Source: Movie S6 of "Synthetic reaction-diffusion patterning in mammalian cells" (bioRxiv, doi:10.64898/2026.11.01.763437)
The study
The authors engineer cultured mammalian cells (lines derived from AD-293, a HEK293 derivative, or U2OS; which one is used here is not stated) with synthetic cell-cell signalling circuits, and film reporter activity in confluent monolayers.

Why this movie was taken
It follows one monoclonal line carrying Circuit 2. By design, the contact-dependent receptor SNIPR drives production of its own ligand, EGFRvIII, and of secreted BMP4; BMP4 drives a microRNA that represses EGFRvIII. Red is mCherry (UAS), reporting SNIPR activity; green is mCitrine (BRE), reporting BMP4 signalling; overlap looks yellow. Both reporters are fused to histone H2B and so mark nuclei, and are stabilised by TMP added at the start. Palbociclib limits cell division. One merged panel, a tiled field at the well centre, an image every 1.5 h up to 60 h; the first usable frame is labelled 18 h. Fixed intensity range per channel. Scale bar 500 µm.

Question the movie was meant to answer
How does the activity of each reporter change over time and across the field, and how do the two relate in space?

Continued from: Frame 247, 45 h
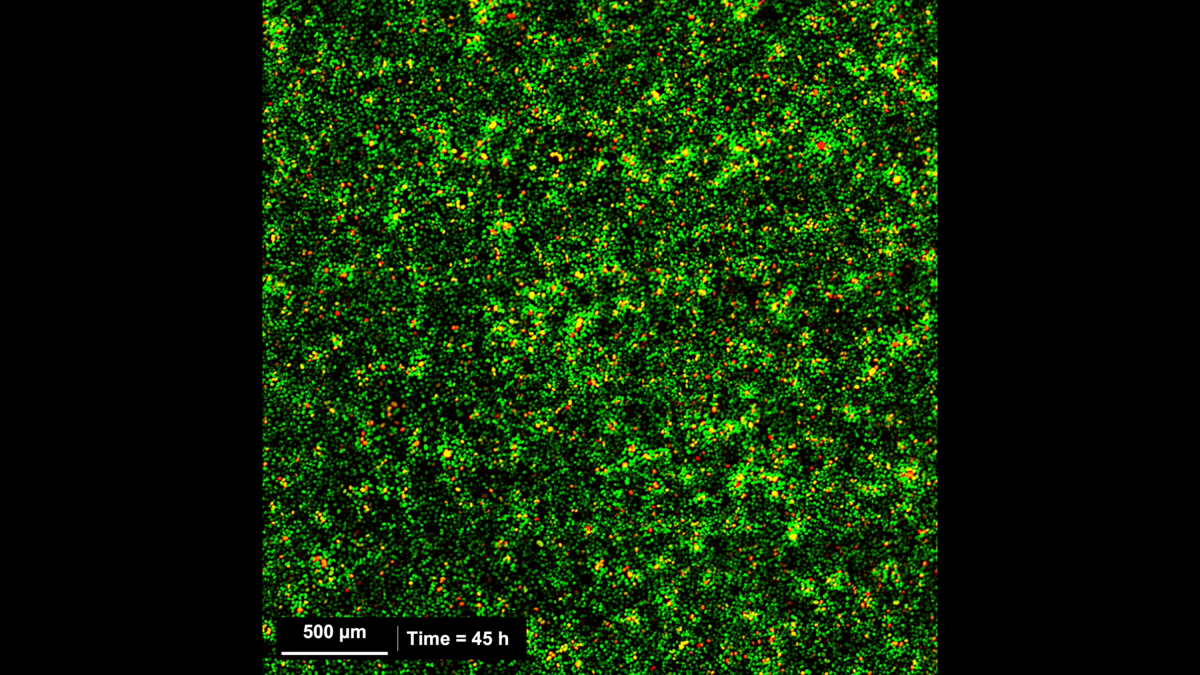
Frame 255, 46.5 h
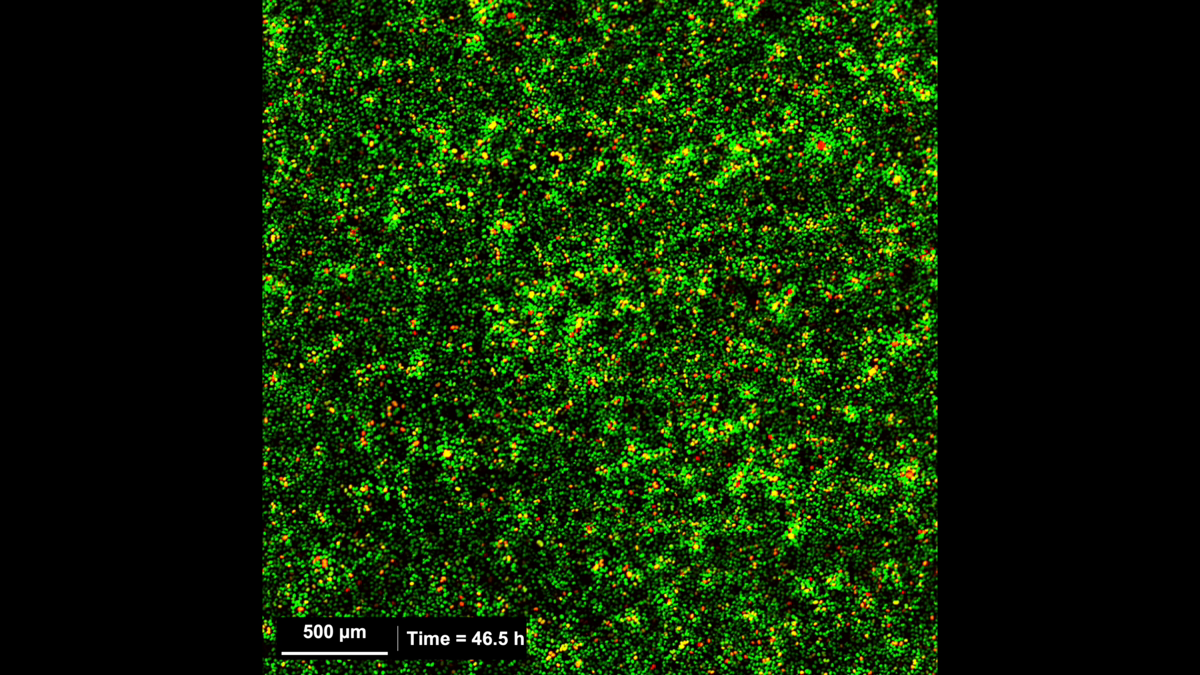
SNIPR activation gains about 7% more nuclei from 45 to 46.5 h, and the mCitrine-rich patches brighten by about 2% without moving. No front forms.

The pattern shows how far SNIPR and BMP activity can separate locally. A loose group of mCherry-positive nuclei in the lower left half of the tissue sits in a sparsely populated area among dim neighbours, with no mCitrine halo. Most of these cells were dark at 30 h, so they are recent activations, not leftovers; their BMP4 may not have had time to build a visible response, or they have too few close neighbours to capture it. By contrast, a small mCitrine-rich rosette right of centre, in the lower half, surrounds a single double-positive nucleus that has carried mCherry since at least 18 h. Its neighbours within about 50 µm are twice as bright as nuclei just beyond, while almost none of them has gained mCherry. A lone, long-lived source thus seems enough to drive BMP signalling in the adjacent cells without igniting them. Age of activation may therefore matter more for a halo than the present strength of mCherry.

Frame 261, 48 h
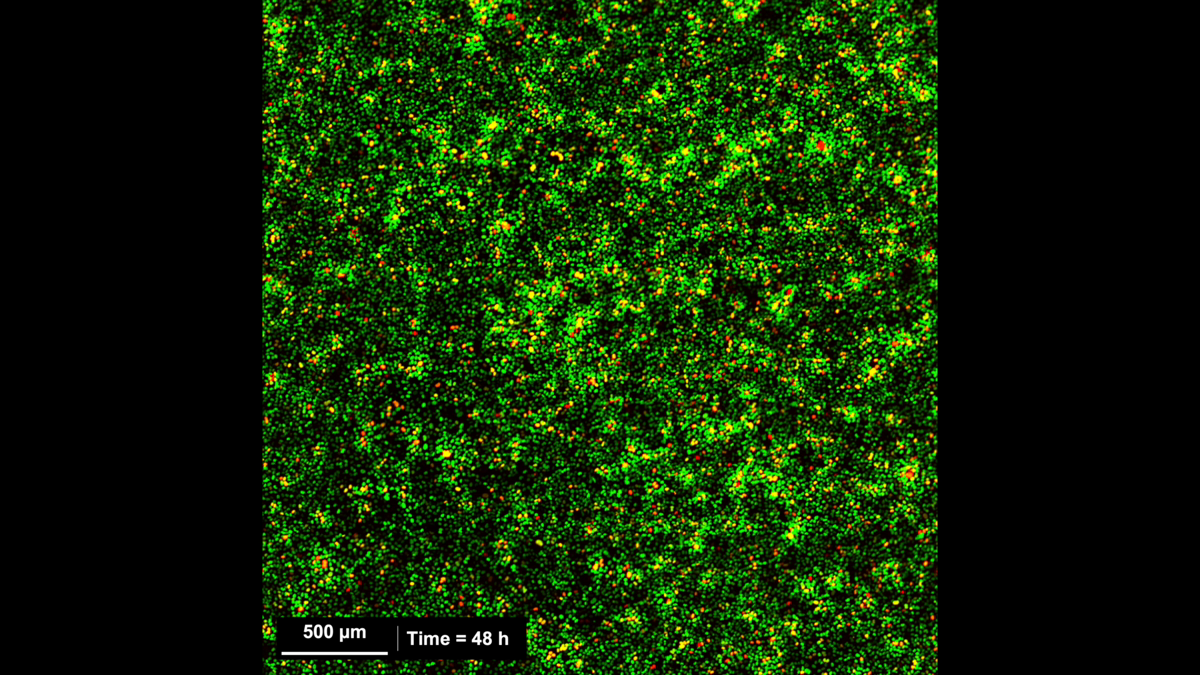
Between 46.5 and 48 h about 7% more nuclei come to carry mCherry, without a front, and the mCitrine-rich patches, including the ring around the upper-right group and the oblique band beside it, gain about 2% within the same outlines. The tissue between them dims by about 1%.

The BMP-responding patches have now stayed in place for about 12 h, so their sources are probably anchored in particular cells rather than moving through the monolayer. They vary in size and spacing: brightness is correlated over about 100 µm and shows no clear preferred distance to the next patch, as expected if BMP4 spreads from sporadically activated cells. A self-organising activator-inhibitor pattern would more often give regular spacing, though noise and uneven cell packing could disguise it. The stabilised H2B reporters also favour apparent permanence: a source that fell silent recently could still leave its mCherry and surrounding mCitrine in place.

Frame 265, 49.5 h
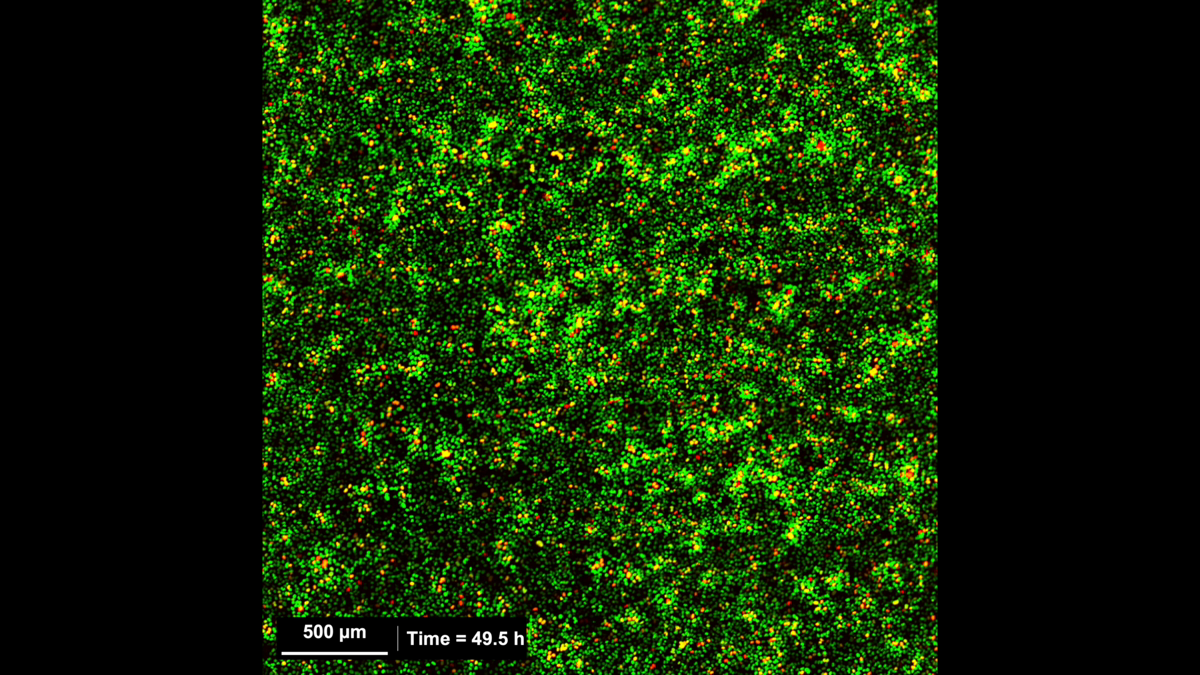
From 48 to 49.5 h SNIPR activation again gains about 6% more nuclei, now roughly one in five, and the mCitrine-rich patches brighten by about 2% while the tissue between them loses a little. No front appears.

The small BMP-responding rosette right of centre remains organised around its single double-positive nucleus. Conversely, several strongly mCherry-positive cells nearby, with little mCitrine of their own, still sit among dim neighbours. Most of these became conspicuous only after about 36 h, whereas the rosette's core was positive by 18 h. Accumulated mCherry at one moment is therefore a poor guide to the BMP response around a cell. A persistent source can feed a compact cluster long enough for stabilised H2B-mCitrine to build up, while recent activations may not have done so yet; they may also secrete less, be unhealthy or lack close neighbours.

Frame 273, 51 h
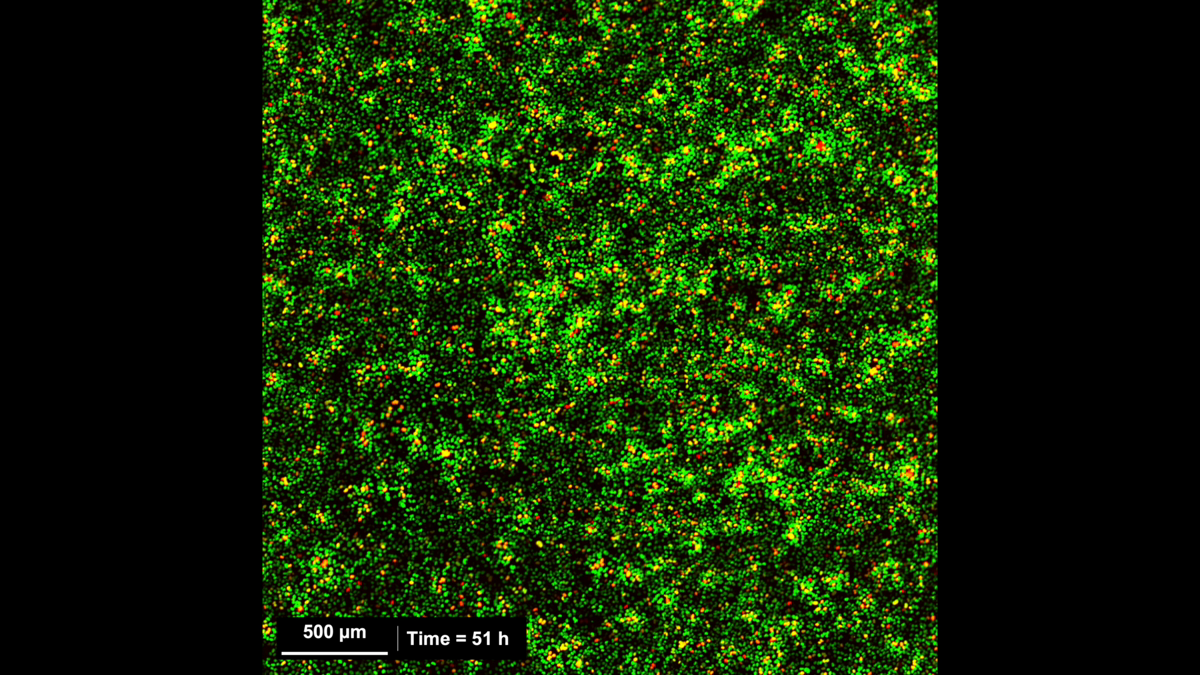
SNIPR activation reaches about 7% more nuclei between 49.5 and 51 h, and the BMP-responding patches gain slightly without moving. Around the upper-right group, the mCitrine-rich ring has begun to include mCherry-positive cells: about 6 of some 24 nuclei between 30 and 100 µm from its centre, compared with one or two for most of the movie. That only brings the ring up to the average of the tissue, so it may be a delayed, weak relay or the same sporadic activation seen elsewhere.

Local cell positions are less fixed. In the small cluster beside the cell-poor gap right of centre, the double-positive nuclei lose their tight streak and look looser and slightly dimmer, while nearby mCitrine-positive nuclei persist. The cells have probably shifted relative to one another, perhaps partly out of focus. A SNIPR shutdown is a poor explanation, because a stabilised H2B reporter should not fade this fast.

Small rearrangements like this could remake contacts without starting a front. That fits neighbours receiving little EGFRvIII, but does not show whether microRNA repression or weak expression sets the limit.

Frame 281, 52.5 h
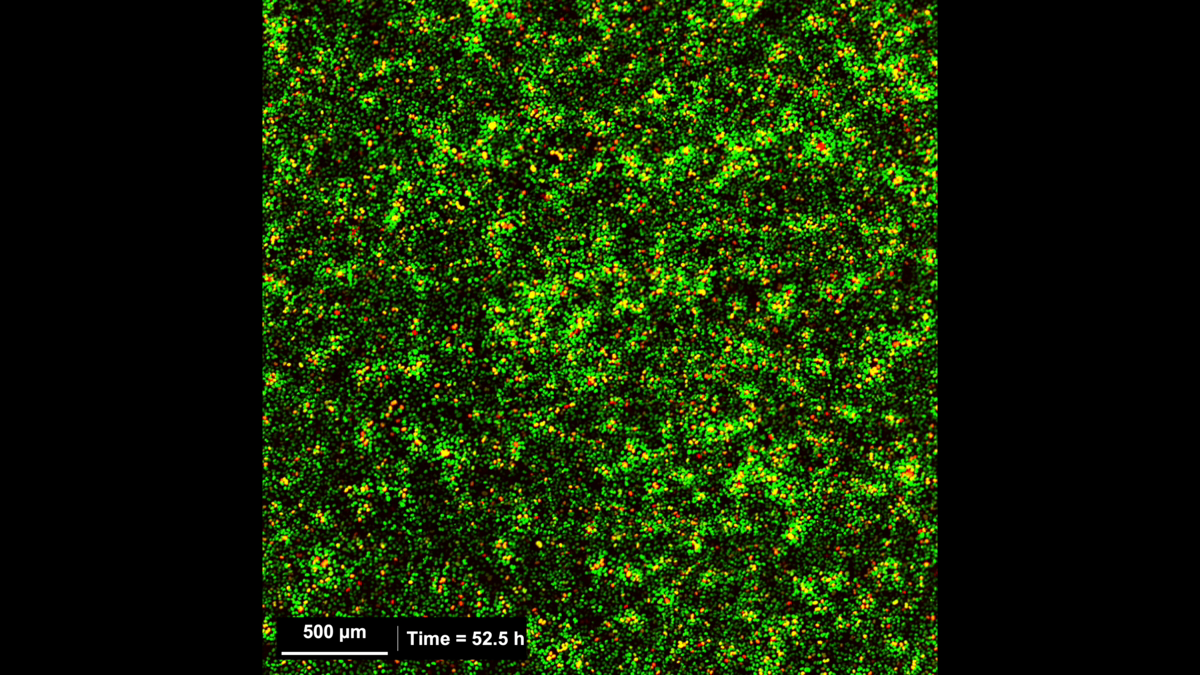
From 51 to 52.5 h SNIPR activation gains about 7% more nuclei, and the BMP-responding patches gain about 2% while the tissue between them does not change. Growth thus continues without a front or any obvious widening of the upper-right ring.

The pattern helps with the crowding question. Much of the tissue between patches, including the zone below the upper-right ring, is filled with closely spaced nuclei that carry only weak mCitrine, while a few true cell-poor gaps remain right of centre and near the right edge. Nuclei are packed only slightly more densely in the brightest patches, yet each is about twice as bright. Most of the contrast therefore probably reflects differences in accumulated BMP signalling per cell, not missing cells, although density could still influence how much BMP4 each cell captures. The dim tissue is also where SNIPR activation is rarest: fewer than a tenth of its nuclei are strongly mCherry-positive, against more than a third in the brightest patches. Strong BMP response therefore does not mark the places where SNIPR fails, as it would if repression were simply on or off; sources and their BMP4 go together.

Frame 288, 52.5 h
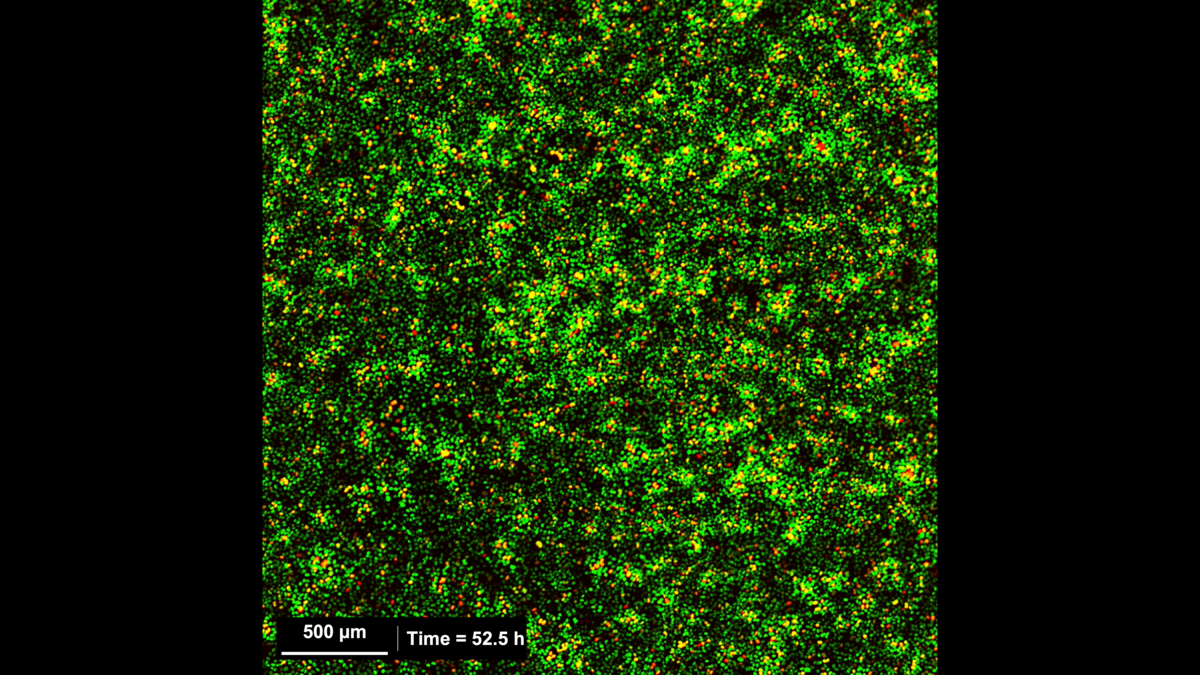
No biological time separates these two images: both carry the 52.5 h clock and show the same monolayer, with each reporter-positive nucleus in the same place. Their match therefore adds no evidence that SNIPR or BMP signalling is steady.

The tissue at this moment does suggest how BMP-responding patches reach different sizes. Just left of centre, mCitrine-rich nuclei fill a patch roughly 500 µm across, far larger than the ring around the upper-right group, and many mCherry-positive cells, often double-positive, are scattered through it rather than gathered in one core. Several nearby sources are probably pooling their BMP4 there, so a broad patch need not mean that BMP4 travels far from any single cell. A locally more responsive group of cells could look similar. Even among these closely spaced SNIPR-reporter-positive cells, many neighbours remain mCherry-negative.

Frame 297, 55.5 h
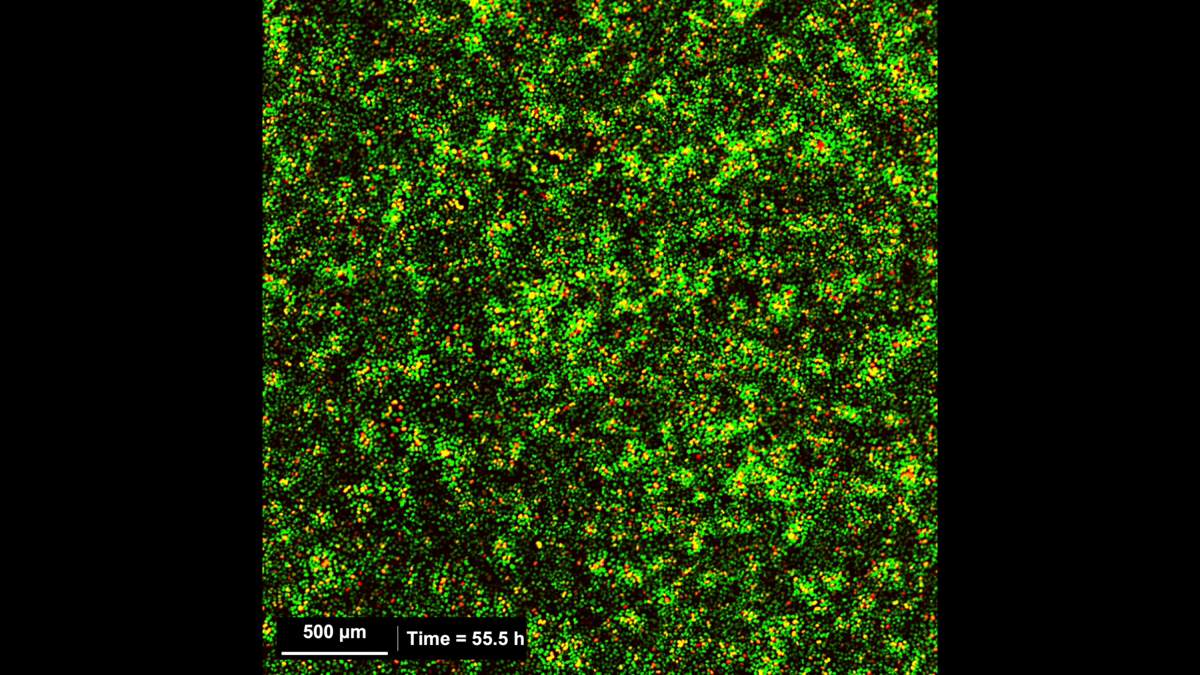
SNIPR activation keeps growing from 52.5 to 55.5 h, with about 14% more nuclei carrying mCherry, and the BMP-responding patches gain about 3% within their outlines. Neither the broad patch left of centre nor the upper-right group sends out a front.

The pattern shows where inhibition could act. Many mCherry-positive nuclei, including most in the broad patch, also carry mCitrine, whereas mCherry-only cells are a scattered minority, about one in ten. Cells that have activated SNIPR therefore often respond to BMP themselves, probably to a mixture of their own and their neighbours' ligand. By design, microRNA induced in these cells would silence EGFRvIII in the senders as well as in potential recruits, which could keep each activation short-range. Because both reporters are stabilised, however, double-positive nuclei need not have had both pathways active at once, and EGFRvIII itself is unseen.

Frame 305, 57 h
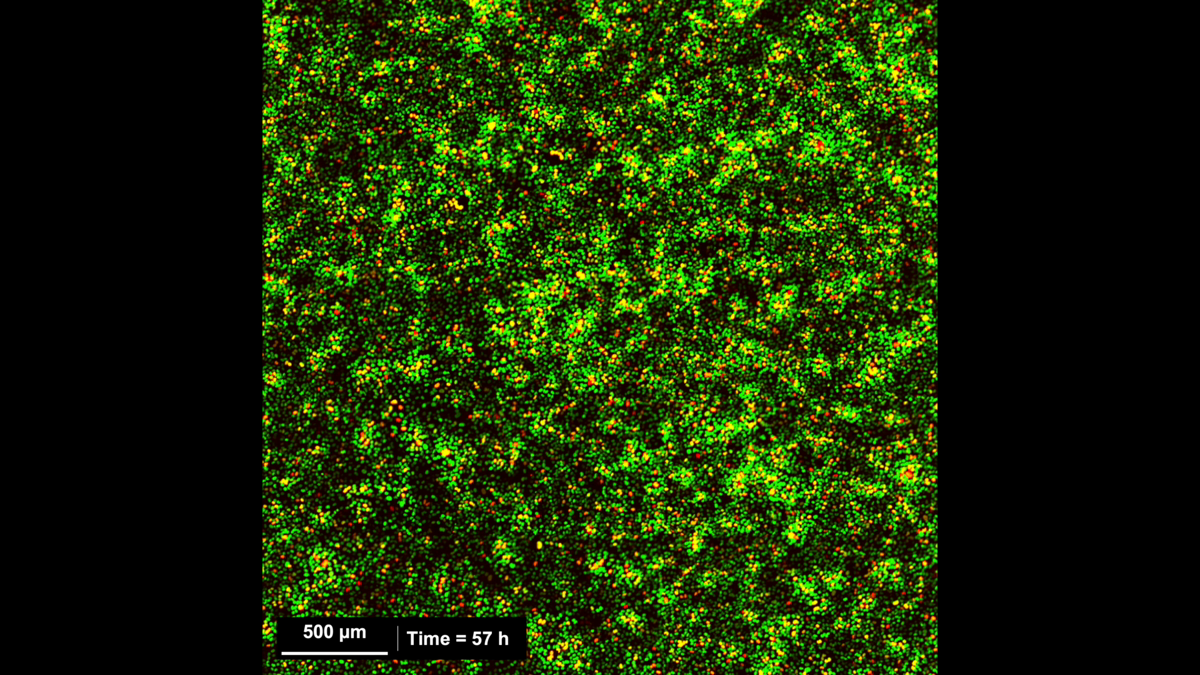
SNIPR activation adds about 7% more nuclei between 55.5 and 57 h, and mCitrine rises by 1 to 2% across the tissue. No front forms. A faint mCherry haze now also covers cell-free gaps, so very weak mCherry in dim nuclei cannot be read as activation.

The location of the gains suggests that relay does occur, at short range. Nuclei that have become mCherry-positive since 54 h lie within about 35 µm of an older positive cell in nearly 80% of cases, against about half expected for random nuclei, and in the lower right double-positive nuclei gather in small clusters within mCitrine-rich patches. A source cell may have activated one or a few contacts before BMP-induced microRNA, or simply weak EGFRvIII expression, stopped the chain. Independent activation in locally responsive cells could also produce these clusters. The record so far therefore argues against a travelling front more strongly than against any relay.

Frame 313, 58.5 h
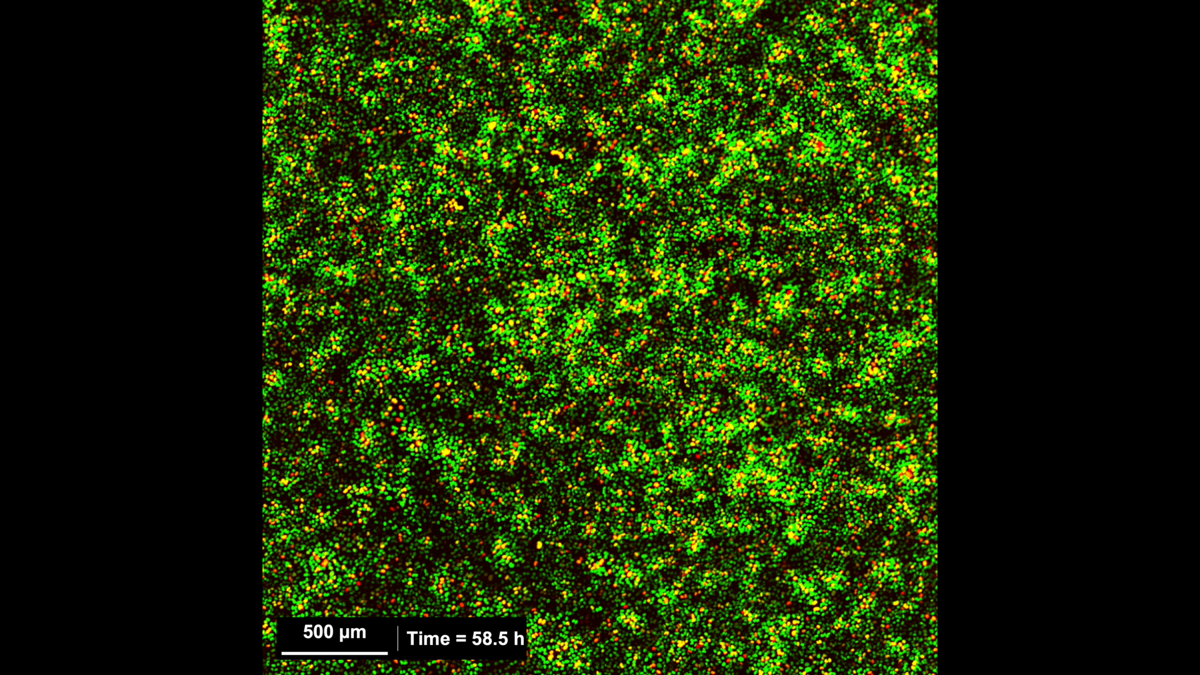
Activity still accumulates from 57 to 58.5 h: about 6% more nuclei carry mCherry, and mCitrine rises by about 2%, now in the dimmer tissue as well as in the patches. No front forms.

The cluster beside the cell-poor gap right of centre, whose cells loosened at 51 h, still has a double-positive core surrounded by mCitrine-rich nuclei, with much dimmer nuclei only a few cell diameters away. That rearrangement neither ended the local BMP response nor started a front. The steep drop suggests that most BMP4 acts close to its source. In the fly wing disc, receptors clear the BMP homologue Dpp by taking it up, and the heparan sulfate chains of the glypican Dally keep Dpp on the cell surface by opposing that uptake [PMC10945656]; capture of this kind, or escape into the overlying medium, could shorten the range here, but neither is visible. A threshold in the BRE reporter could also make a shallower ligand gradient look this sharp.

